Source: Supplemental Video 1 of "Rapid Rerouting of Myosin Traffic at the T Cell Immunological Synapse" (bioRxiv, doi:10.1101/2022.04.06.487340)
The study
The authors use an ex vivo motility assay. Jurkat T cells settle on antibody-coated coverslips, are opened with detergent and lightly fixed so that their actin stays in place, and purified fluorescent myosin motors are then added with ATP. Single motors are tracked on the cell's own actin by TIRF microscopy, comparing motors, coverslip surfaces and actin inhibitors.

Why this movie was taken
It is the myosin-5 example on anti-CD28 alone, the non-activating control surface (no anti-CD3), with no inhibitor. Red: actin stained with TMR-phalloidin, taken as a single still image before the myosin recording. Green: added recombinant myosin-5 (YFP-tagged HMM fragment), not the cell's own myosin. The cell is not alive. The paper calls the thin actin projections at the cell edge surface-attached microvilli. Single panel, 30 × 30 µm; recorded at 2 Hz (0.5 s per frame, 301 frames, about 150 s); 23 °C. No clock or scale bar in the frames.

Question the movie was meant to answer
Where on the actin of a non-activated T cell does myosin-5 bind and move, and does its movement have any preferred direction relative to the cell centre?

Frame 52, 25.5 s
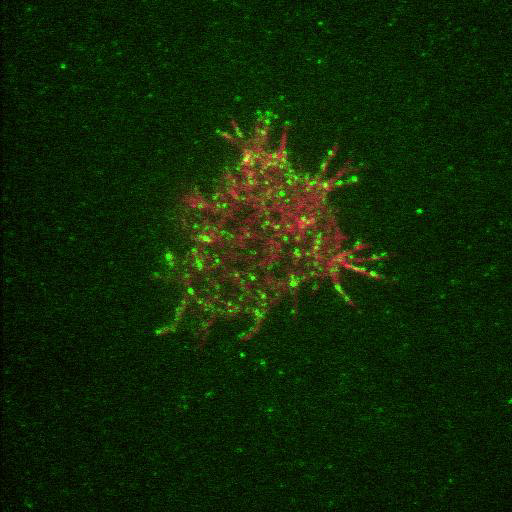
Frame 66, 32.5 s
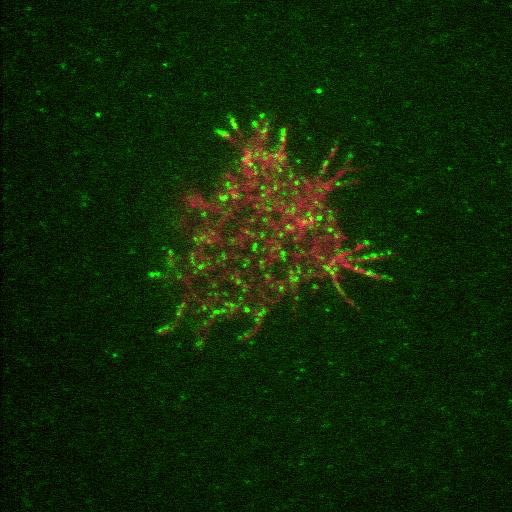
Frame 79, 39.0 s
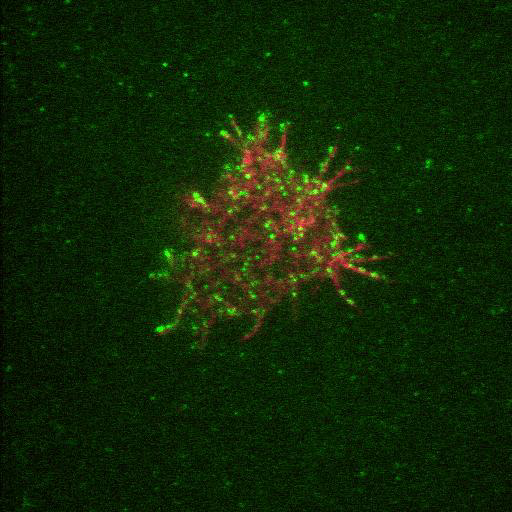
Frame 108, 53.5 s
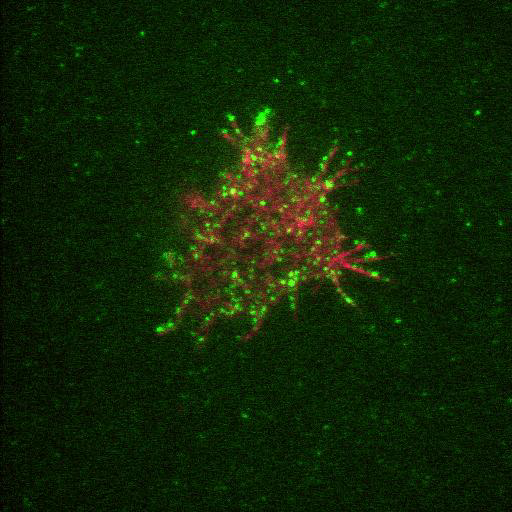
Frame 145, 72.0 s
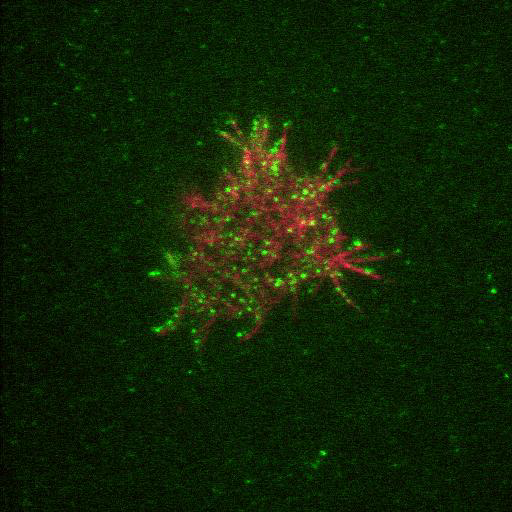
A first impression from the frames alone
One basal site repeatedly gathers near-stationary motors while most runs on its shaft start beyond it. Seen: clusters return to about the same place at 25 to 33, 50 to 56, 69, 85, 95.5, 103 to 108 and 121 to 143 s, and the site is weak or bare between. Runs on the outer shaft mostly begin farther out. Established: myosin-5 walks to barbed ends and can pause there. Inference: barbed ends may converge at this junction, or crossing filaments may block motors, making a polarity trap at a microvillus root rather than an entrance to it.

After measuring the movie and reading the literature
Motors crowd a microvillus root; no trap shown
On one opened, dead T cell, added myosin-5 motors crowd 11 times in 150 seconds at the root of one thin projection, but other spots on the cell are as busy, and motors seem to land there, move little and come off rather than being drawn into a trap.

First, what could not be shown: whether motors pass from the cell body through this root into the shaft. No track passes, but only 3 through-tracks were linked at 42 other peaks combined, so the absence says little. Filament ends are not visible, and no other movie shows this cell.

Myosin-5 walks toward barbed ends, so on microvilli it should stream outward, and here it does: 24 of 26 displaced shaft tracks head out. The reader saw motors pile up at the root of one faint microvillus while shaft runs begin farther out, and proposed a trap where barbed ends converge.

The pile-up is real. After drift correction this site is above threshold in 11 episodes totalling 71 s, against averages of 4.9 episodes and 26.6 s at 43 intensity peaks. It is not unique: rank 5 of 43 for time above threshold, rank 4 of 52 for intensity, and two places elsewhere have as much confined dwell. Two of ten microvilli have a clear peak near the root.

Are motors held? The evidence is mixed. Of discs with as many landings (40), this one has the lowest net displacement and the most confined dwell. But track life is only moderately long, a tight stationarity test is ordinary, the signal forgets itself within seconds, and spots per landing equal the cell average. This points to frequent landing, short movement and turnover.

Is it a trap? Known end-points, the 11 microvillus tips, register as sinks in a directional-flow measure, with a median above 91% of random points. The root is ordinary, and linked arrivals equal departures, two each. The interval on net inflow is wide, so a weak trap remains possible; 5 of 8 displaced tracks just above the site do head toward it. I first read the flow as a junction fed sideways and drained both ways, but that pattern is only the 83rd to 95th percentile among 42 peaks, shifts with lag, and disagrees with those track headings. I no longer claim it.

The paper plots this cell in Fig. 2A: a root patch, a short mixed gap and an outward bundle can be seen, without comment in the text read. Fig. 4 only pools by radius. Myosin-5a cargo meeting crossings in vitro is the nearest opened result.

Conclusion: a recurrent crowding hotspot at one microvillus root in one cell is seen. Its cause is untested. Landing plus short movement is likeliest (0.55), partial blocking next (0.2), and the polarity trap is not supported (0.12). The site was chosen after viewing, which inflates every rank.

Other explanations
(1) Barbed-end polarity trap (reader), about 0.12. Against: net inflow is 46th of 56 body maxima; 42% of random body points are lower; the same measure finds real sinks, with a median of 1.01 at 11 microvillus tips, above 91% of random points; at the 42 other peaks net inflow percentile is 38-76 across three settings; linked arrivals equal departures, 2 and 2. For: lateral inflow at the default setting; 5 of 8 displaced tracks at y 268-277 head outward, toward the site, and only 1 inward. Net-inflow 5-95% interval (-0.37 to 0.67) is wide: a weak trap is not excluded.
(2) Crossing filaments partly block passage from body to shaft, about 0.2. For: low displacement; no linked passage; shaft runs begin beyond; Fig. 2A gap. Against: low power for passage; no long autocorrelation.
(3) A junction fed along the margin and drained to tip and interior, about 0.05 (my first reading, now narrowed). For: a check sectors and a check axial flow. Against: saddle strength is only 83rd-95th percentile of 42 peaks and sector values change with lag; upward flow at y=274 is contradicted by track headings (5 out, 1 in).
(4) Out-of-plane bundle or membrane fold, about 0.05: depth not measurable; red signal ordinary.
(5) Pure artefact (drift, stuck aggregate, chance selection), about 0.03: drift corrected and signal comes and goes, though post-hoc choice inflates rank.

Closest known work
Nearest opened: PMC5461480 (passages), myosin-5a cargo at actin crossings in vitro: 62% straight, 33% turn, 5% stay or end. Same: crossings as obstacle and alternative track. Differs: liposomes with about 10 motors, purified filaments.
PMC9669029 (passages): myosin thick filaments more confined as branched actin rises. Differs: myosin-2 filaments, reconstituted.
PMC11527427 (passages): Myo10 initiation clusters and tip jams; control of entry at the filopodium base discussed. Differs: another myosin, live cells.
Abstract only: PMC5651867 (Myo10 gathers before filopodia form); PMC5581344 (myosin-V stalls cargo at axon initial segment).
Left as new: only the description of recurrent single-motor crowding at one microvillus root (1 site), not a mechanism.

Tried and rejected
Correlation profile without time reversal suggested convergence, but a static bright spot gives the same, so it was replaced by a time-antisymmetric flow. That suggested a lateral-in, axial-out junction; the added test showed the pattern is not exceptional among 42 peaks, varies with lag, and is not matched by linked tracks, so I dropped it as the main reading. Tight-radius stationarity: ordinary. Site-to-shaft lag correlation: uninformative. Searches for polarity traps or motor cycling found nothing closer.

